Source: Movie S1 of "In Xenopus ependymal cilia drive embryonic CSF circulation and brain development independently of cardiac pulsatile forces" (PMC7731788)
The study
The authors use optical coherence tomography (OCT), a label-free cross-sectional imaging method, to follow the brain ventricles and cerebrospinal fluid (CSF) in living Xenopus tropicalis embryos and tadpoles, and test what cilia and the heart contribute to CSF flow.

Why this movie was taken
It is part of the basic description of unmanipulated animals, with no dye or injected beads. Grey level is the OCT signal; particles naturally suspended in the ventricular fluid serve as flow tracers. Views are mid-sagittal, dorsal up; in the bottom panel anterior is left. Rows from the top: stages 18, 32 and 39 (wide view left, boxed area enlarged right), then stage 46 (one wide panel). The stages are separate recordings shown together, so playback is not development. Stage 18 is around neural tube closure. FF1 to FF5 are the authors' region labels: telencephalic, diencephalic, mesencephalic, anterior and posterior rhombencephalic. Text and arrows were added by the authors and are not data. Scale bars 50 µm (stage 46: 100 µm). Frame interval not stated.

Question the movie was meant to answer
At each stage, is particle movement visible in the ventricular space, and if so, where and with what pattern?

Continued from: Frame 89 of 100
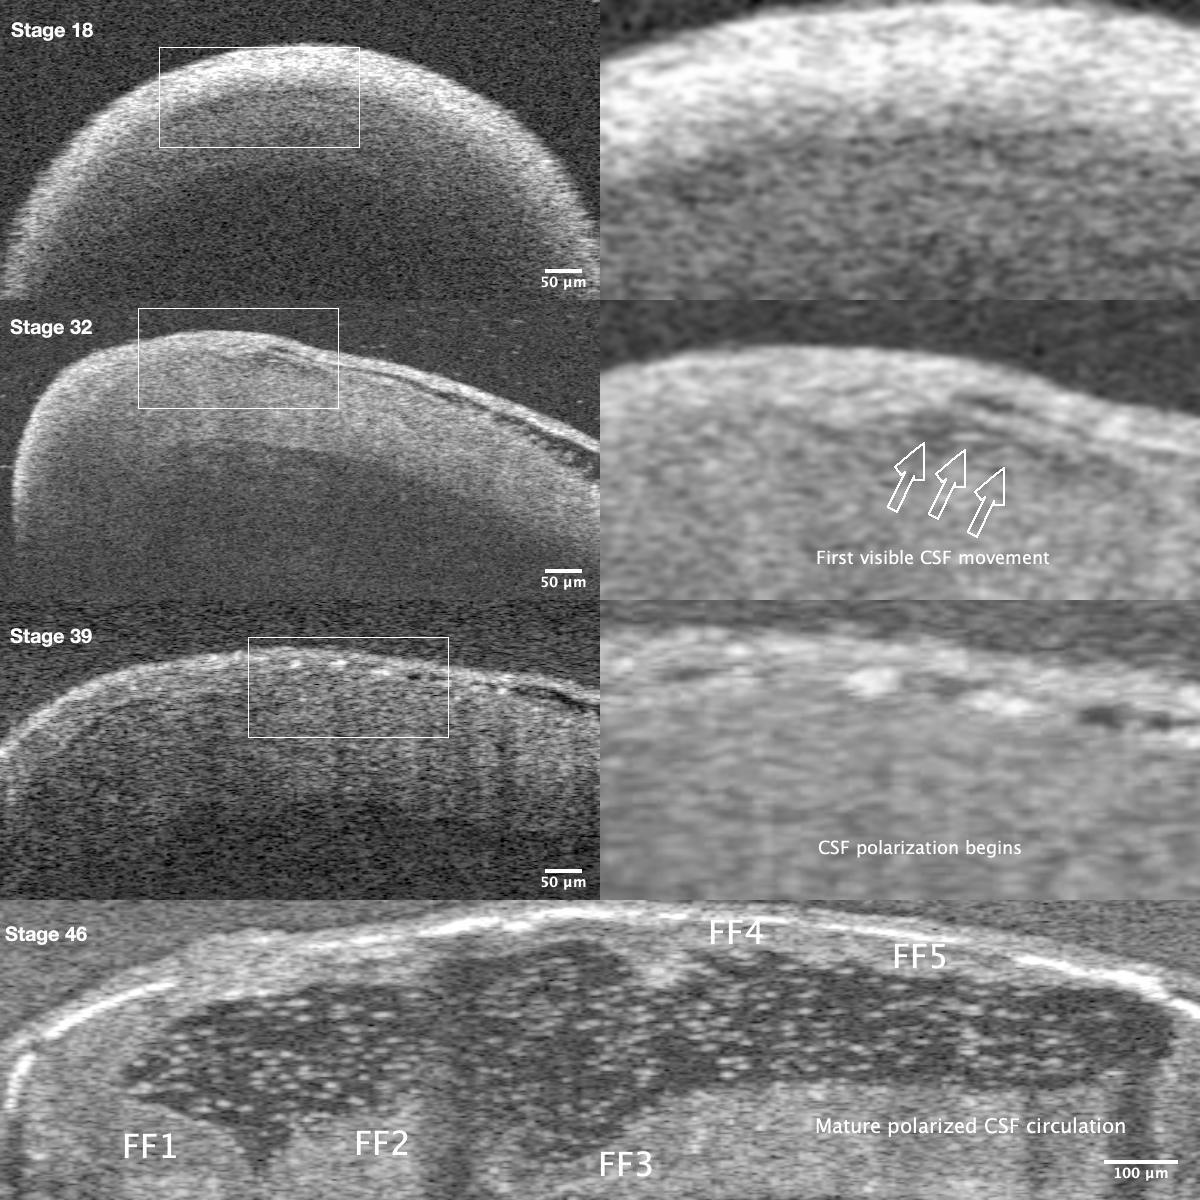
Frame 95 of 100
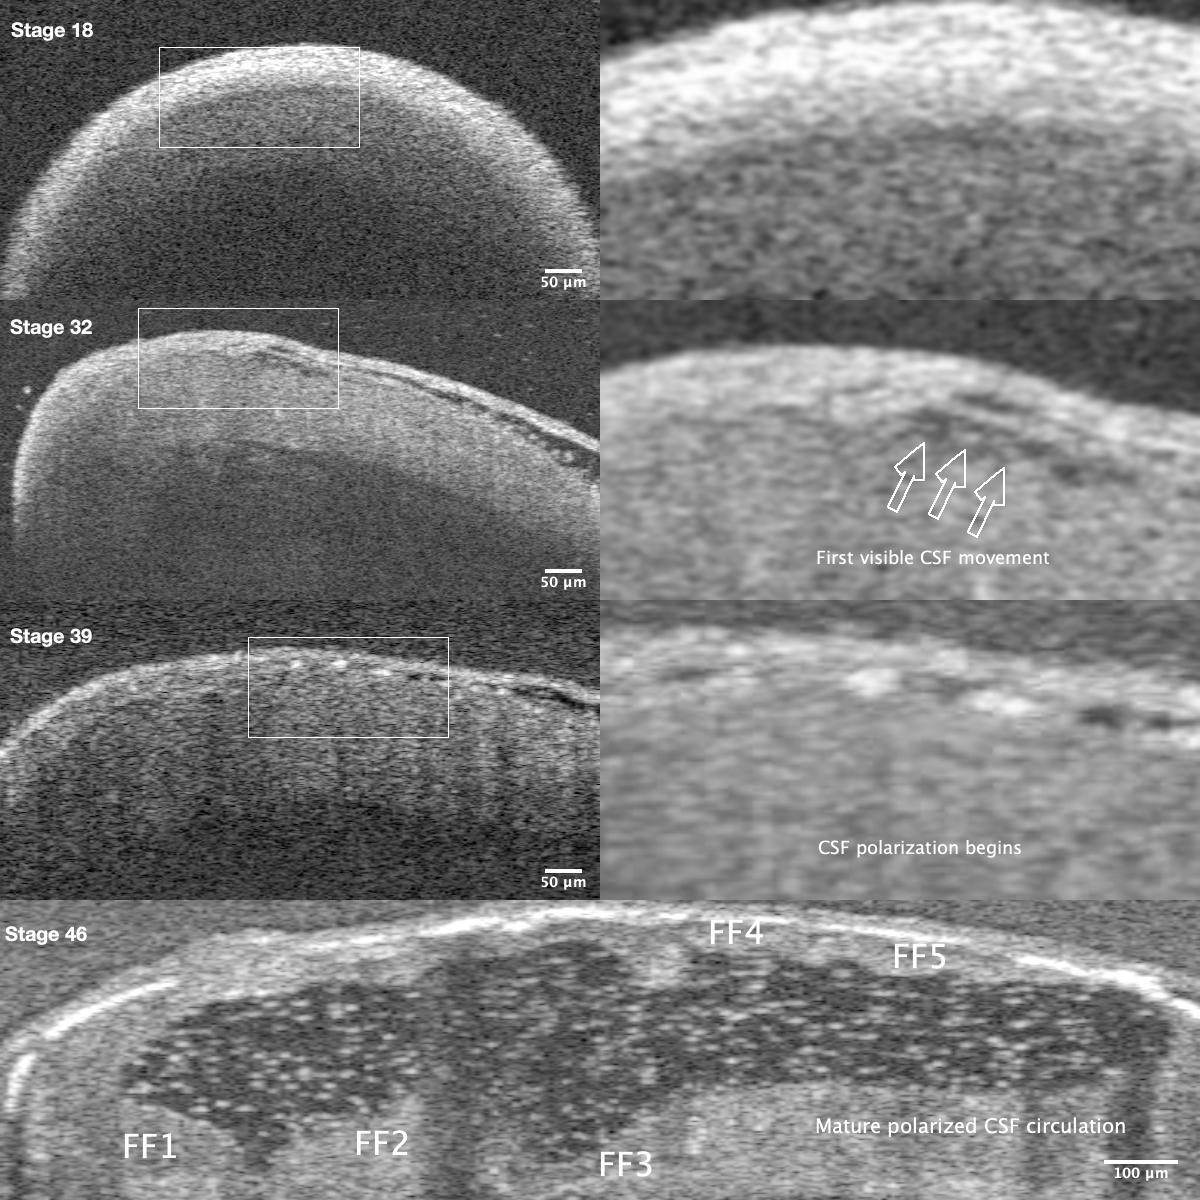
In the stage 32 embryo, the slit darkens again at the first arrow and, less so, beside the next, while the stretch tailward of the last arrow stays pale apart from flicker. The skin contour holds still. A persistent but very narrow space, repeatedly hidden by speckle or slight wall contact, would look like this. No particle runs along the slit, so directed flow is still not shown.

Outside this embryo, a compact, strongly scattering particle has come into view in front of the head, with fainter ones above the back. It moves up toward the crown, as other particles did before passing tailward over the head, so the medium around the embryo keeps flowing along the skin.

The stage 46 CSF circulates as before, headward under the hindbrain roof at about 15 µm per frame and tailward over its floor at about 8, within unmoved walls. At stage 39 the headward drift beneath the roof continues. Stage 18 shows no resolvable fluid movement.

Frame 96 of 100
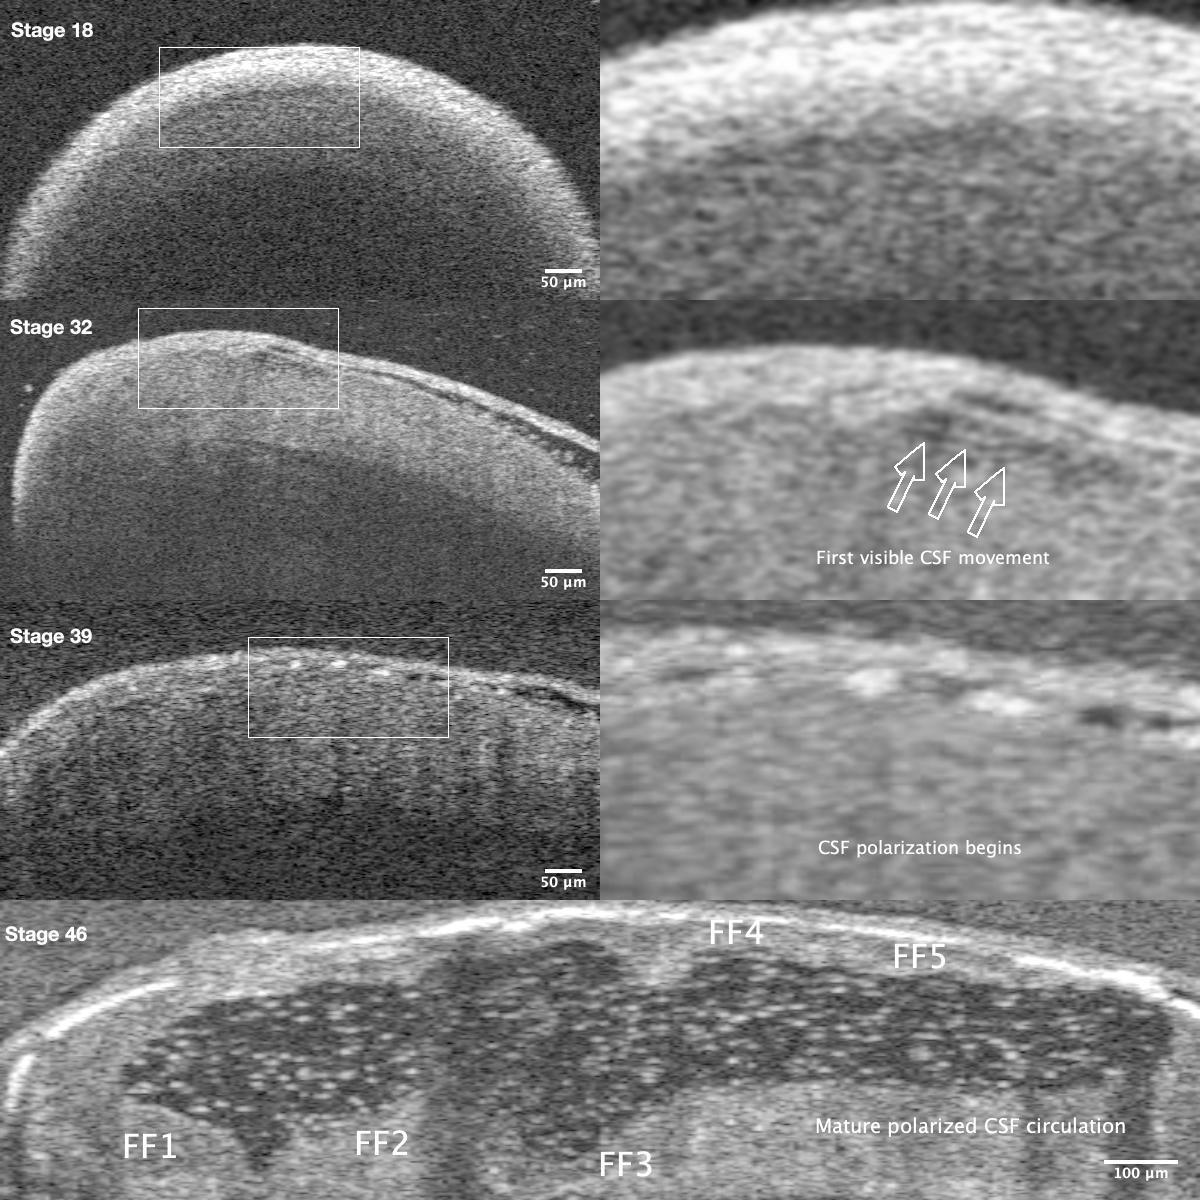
In the stage 32 embryo, the slit becomes paler beside the arrows within a single frame, while its part at the first arrow stays dark and the skin contour does not move. A change this quick is flicker of a very narrow space. Only the headward part is resolved dependably, probably because it is slightly wider. No particle crosses it, so directed CSF flow remains unshown.

Outside the head, the compact particle moves about 4 µm up and back toward the crown. It follows the skin, at about the speed of the particles over the back, so the medium here is flowing too, again as epidermal cilia would drive it.

In the stage 46 tadpole, one frame is enough to see the CSF move headward under the hindbrain roof and tailward over its floor, within unmoved walls. The hindbrain fluid goes several particle widths per frame and the forebrain fluid only a small fraction of that, which is why the eye finds the fast stream hard to follow. At stage 39 the texture beneath the roof again shifts slightly headward; stage 18 shows no movement.

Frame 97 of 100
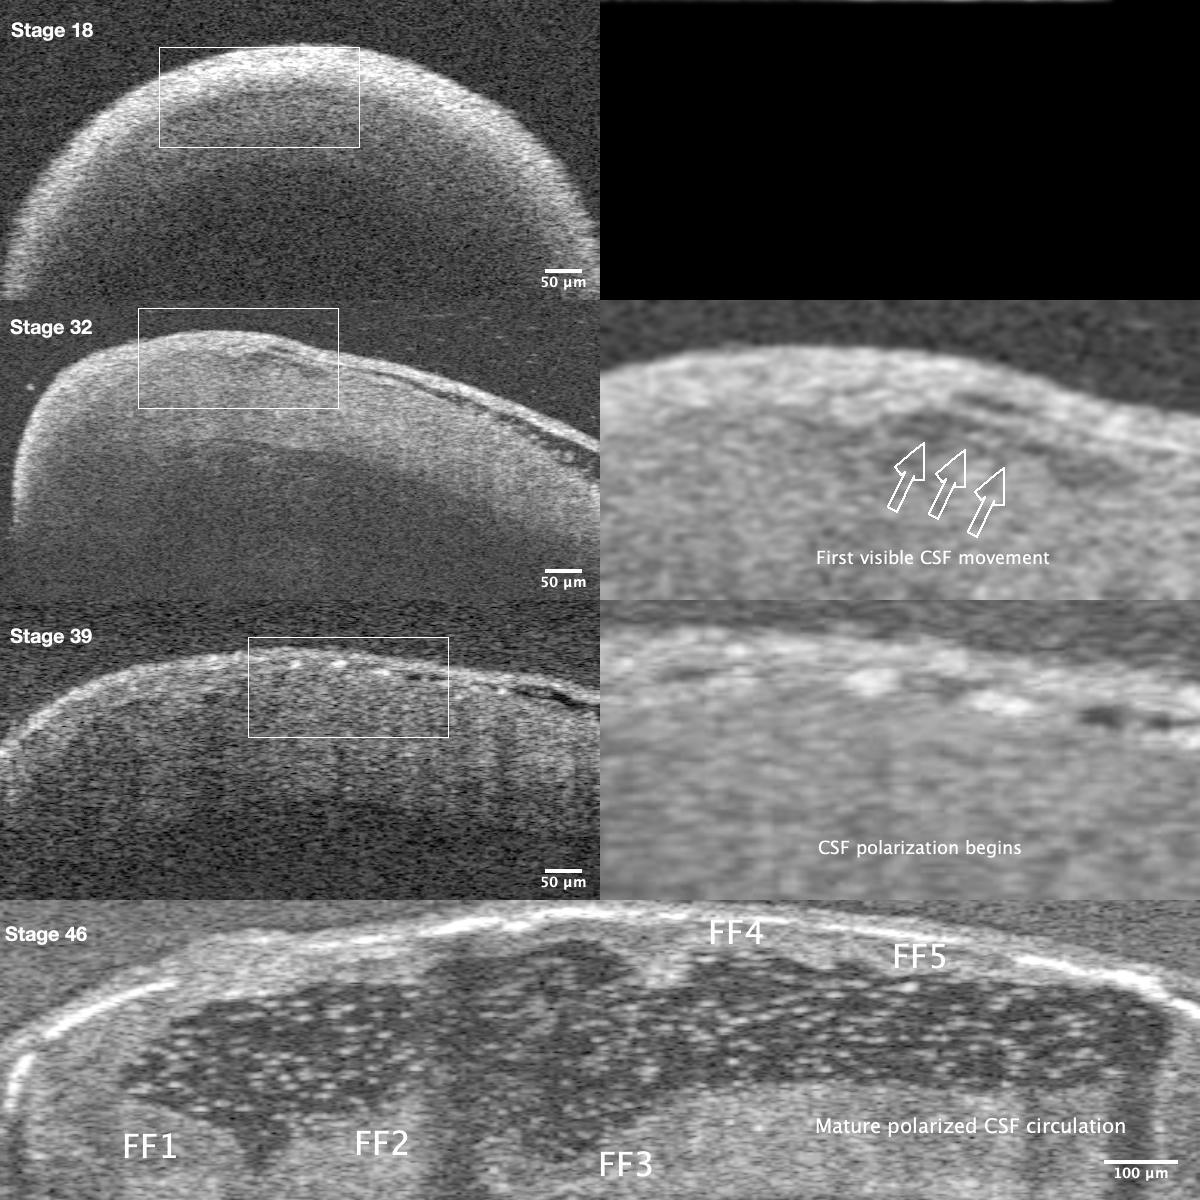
In the stage 32 embryo, the slit shows no change beyond flicker: its headward pocket at the first arrow stays dark and its tailward stretch stays faint. The skin contour is unmoved and no particle lies in the slit, so nothing suggests that young CSF is being carried along. The particle in front of the head moves on by about 3 µm toward the crown, still following the skin.

In the stage 46 tadpole, the hindbrain floor stream continues tailward by about 5 µm in this single step, while roof, floor and dorsal pinch hold. The roof stream is too fast and too changed to match over just this one frame. Flow without visible wall pumping still fits ciliary driving.

At stage 39 the dark spaces are unchanged, and the texture beneath the roof shifts slightly headward. The enlarged stage 18 view is blank in this frame, a display gap rather than an event; the wide view shows the embryo unchanged, still without a resolvable cavity or flow.

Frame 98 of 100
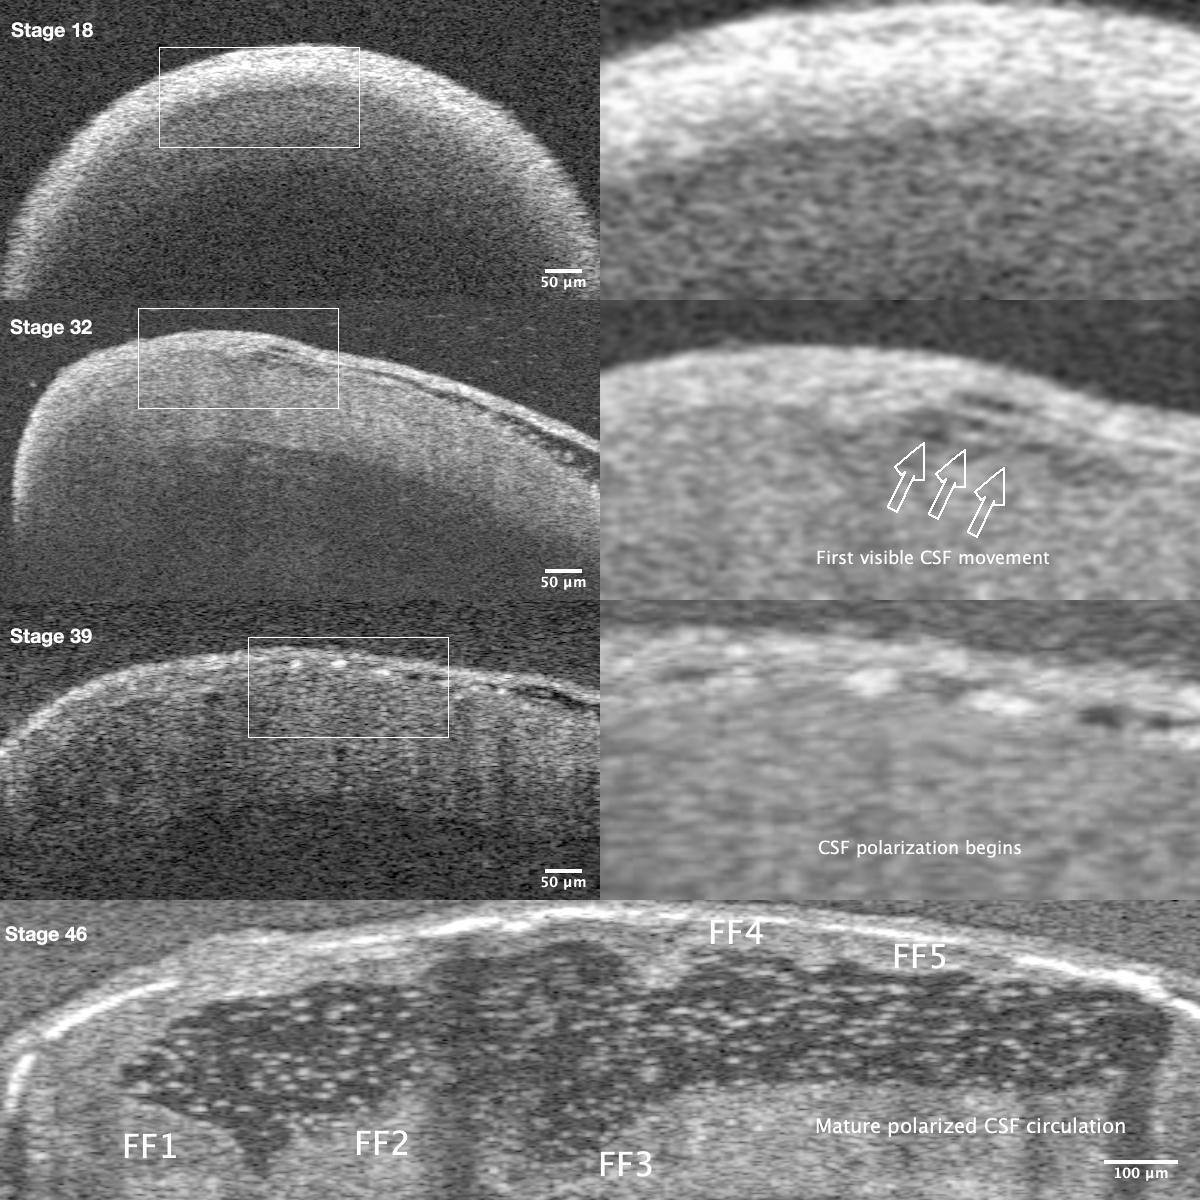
In the stage 32 embryo, the slit is again resolved mainly at its headward end, and the rest stays within single-frame flicker. No particle crosses it. In the medium, the particle in front of the head moves farther toward the crown, by about 6 µm, and fades, probably leaving the imaging plane as the flow carries it along the skin.

The stage 46 CSF still moves headward under the hindbrain roof and tailward over its floor, about 8 µm each in this step, within unmoved walls. Such opposed streams are expected from cilia lining a closed chamber.

The enlarged stage 18 view has returned after its one-frame gap and shows continuous tissue without a resolvable cavity. At stage 39, the dark space farther tailward looks thinner in the wide view, but a one-frame change is not evidence of flow; the better evidence there is the slight headward shift of texture beneath the roof, in the same direction as before.

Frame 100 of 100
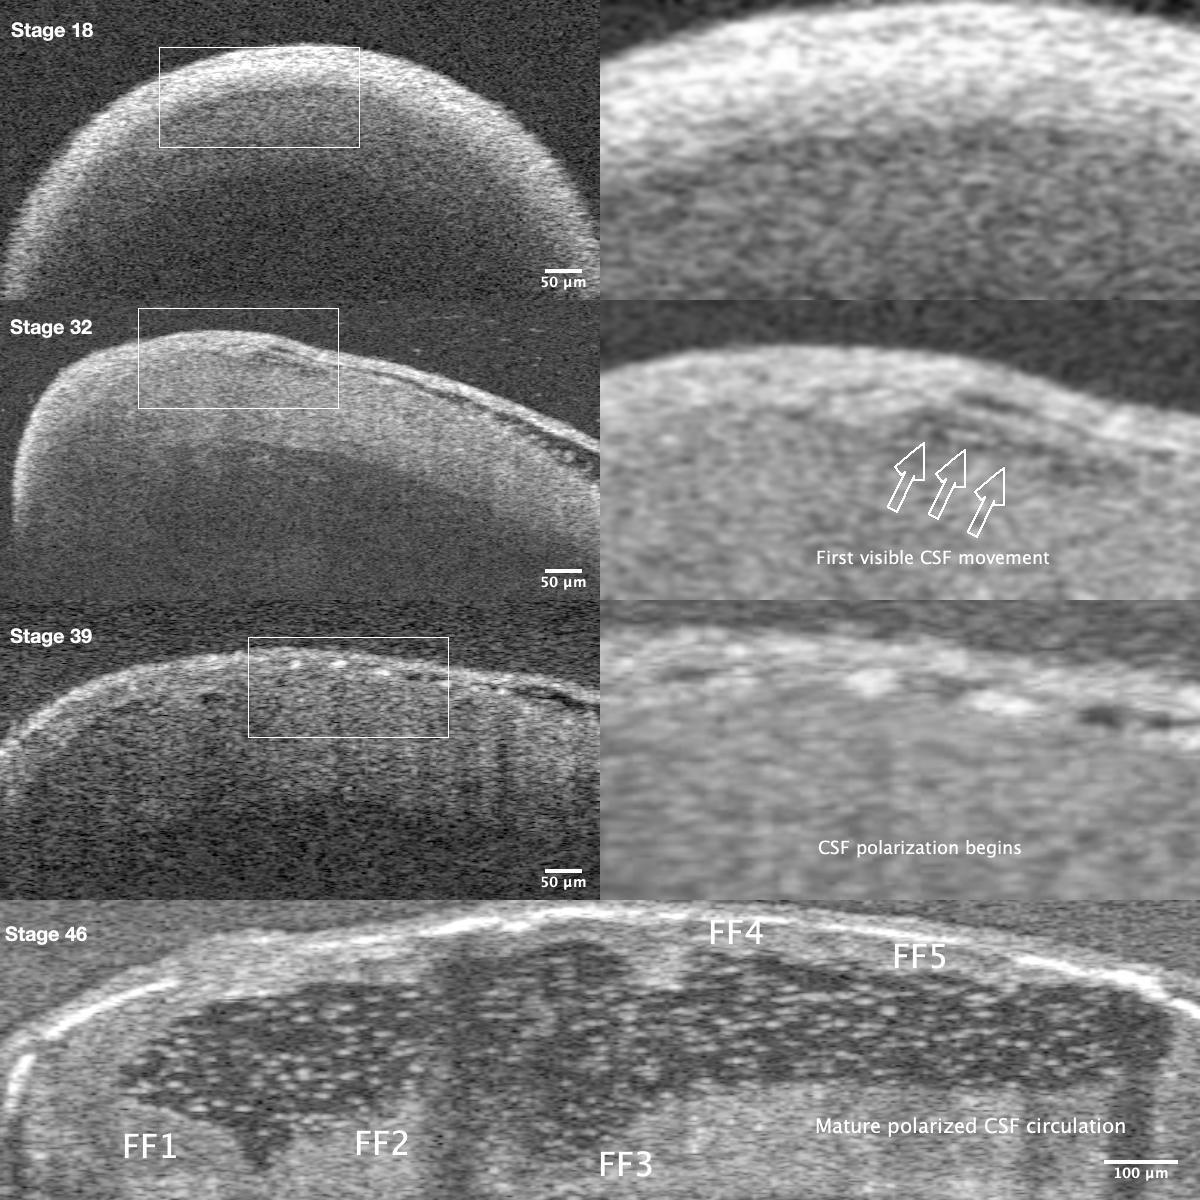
In the stage 46 tadpole, the CSF is still circulating as the recording ends, in the same directions as at the start: headward under the hindbrain roof, tailward over the hindbrain and midbrain floors, with slower loops in FF2 and FF1. The roof, floor and dorsal pinch hold. A fixed pattern of opposed streams, without visible wall pumping, fits beating ependymal cilia and supports the authors' label of a mature polarized circulation. A small cardiac share is not excluded by this recording alone.

At stage 39 the narrow dark spaces hold their shape, while the texture beneath the roof has kept creeping headward past stationary skin. This is much slower than stage 46, and fits polarized flow just beginning.

In the stage 32 embryo, the slit softens at the first arrow and stays faint beyond the last, again within flicker, and no particle travels along it. The rapidly renewing grain below it suggests moving contents, but no direction, so the authors' first CSF movement is possible and not a polarized flow here. Stage 18 shows no resolvable cavity.

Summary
The ventricles are the fluid-filled lumen of the neural tube. In older tadpoles, ependymal motile cilia can drive the CSF, and the heartbeat may rock it. Four separate animals are shown, and the frame interval is unknown, so times and speeds are per frame.

At stage 18 the dorsal tissue stays continuous, with no resolvable cavity or flow (frames 1–100). At stage 32 a thin slit at the arrows darkens and pales in place, and no particle travels along it. Beneath it, a broad grey zone renews its grain almost every frame, while the skin and a dimmer, deeper layer keep theirs. This zone is probably the early ventricle with scattering contents, but the renewal has no common direction. At stage 39 a similar zone drifts slowly and coherently past stationary skin.

At stage 46 the ventricle is one wide chamber full of suspended particles, and the CSF circulates through it in fixed directions from beginning to end. The walls stay within about a micrometre. That fits ciliary driving but does not prove it.

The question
The movie answers this well for stage 46. Particles move in all five regions. In the hindbrain (FF4, FF5) they run headward under the roof at roughly 10–12 µm per frame, turn down behind the dorsal pinch, and return tailward over the floor at about 7–8 µm per frame. The stream behind the pinch divides, and part of it enters the midbrain. FF3 turns the same way: down at its front, tailward along its deep floor at about 2 µm per frame, and slowly headward above. FF2 turns in that sense too, at about 1 µm per frame. FF1 turns the opposite way, at about 0.5 µm per frame, with its floor fluid moving headward. Where midbrain meets hindbrain, flow is headward above and tailward below. The pattern and the speed ranking agree with earlier OCT work in this species' genus, which named the five flow fields (PMC6470164); that work also describes FF4 as a small separate loop of opposite sense, which I could not resolve clearly. The authors' "mature polarized" circulation is supported.

At stage 39 the enlarged view shows texture creeping headward beneath the roof, sinking toward the head and rising on the tailward side, in every part of the recording. This fits "CSF polarization begins". I am moderately sure: that view is heavily smoothed in time, so its speed is not reliable, and the wide view supports it only weakly. At stage 32 no directed flow is shown; the authors' "first visible CSF movement" may refer to the local changes at the arrows. Stage 18 shows none.

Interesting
1. Particles in the medium move steadily tailward along the stage 32 skin, about 3–4 µm per frame over the head, including one that passes up the front of the head in frames 94–98. Multiciliated epidermal cells, whose effective stroke points tailward (PMC4741028), probably drive this; a bulk current is possible. Comparing embryos with disabled epidermal cilia, using added beads, would test it.

2. The young ventricle may be hidden in plain sight. At stages 32 and 39 the zone with fast-renewing grain lies between a steady roof and a steady deeper layer, and in the study's stage 30 embryo injected beads occupy such a zone and stay put. The renewal could therefore be random jostling of small scatterers rather than flow. One study of X. laevis found the ventricles nearly closed at stages 30–34 (PMC3350447), so its identity is uncertain. A lumen dye with OCT in the same embryo would decide. The bright specks in the dark space under the skin of the back are not tracers: they are present and unmoving from start to end.

3. The hindbrain CSF moves many times faster than the forebrain CSF in the same connected chamber. Differences in ciliation could explain this, and choroid plexus secretion has been suggested to contribute (PMC6470164). I found no rhythm in the flow, but the unknown frame interval limits that test. The study's separate recording of tadpoles before and after cardiac ablation is described by the authors as showing unchanged CSF circulation, which argues against the heart as the main drive. Mapping cilia against the flow in one animal would show how much they explain.

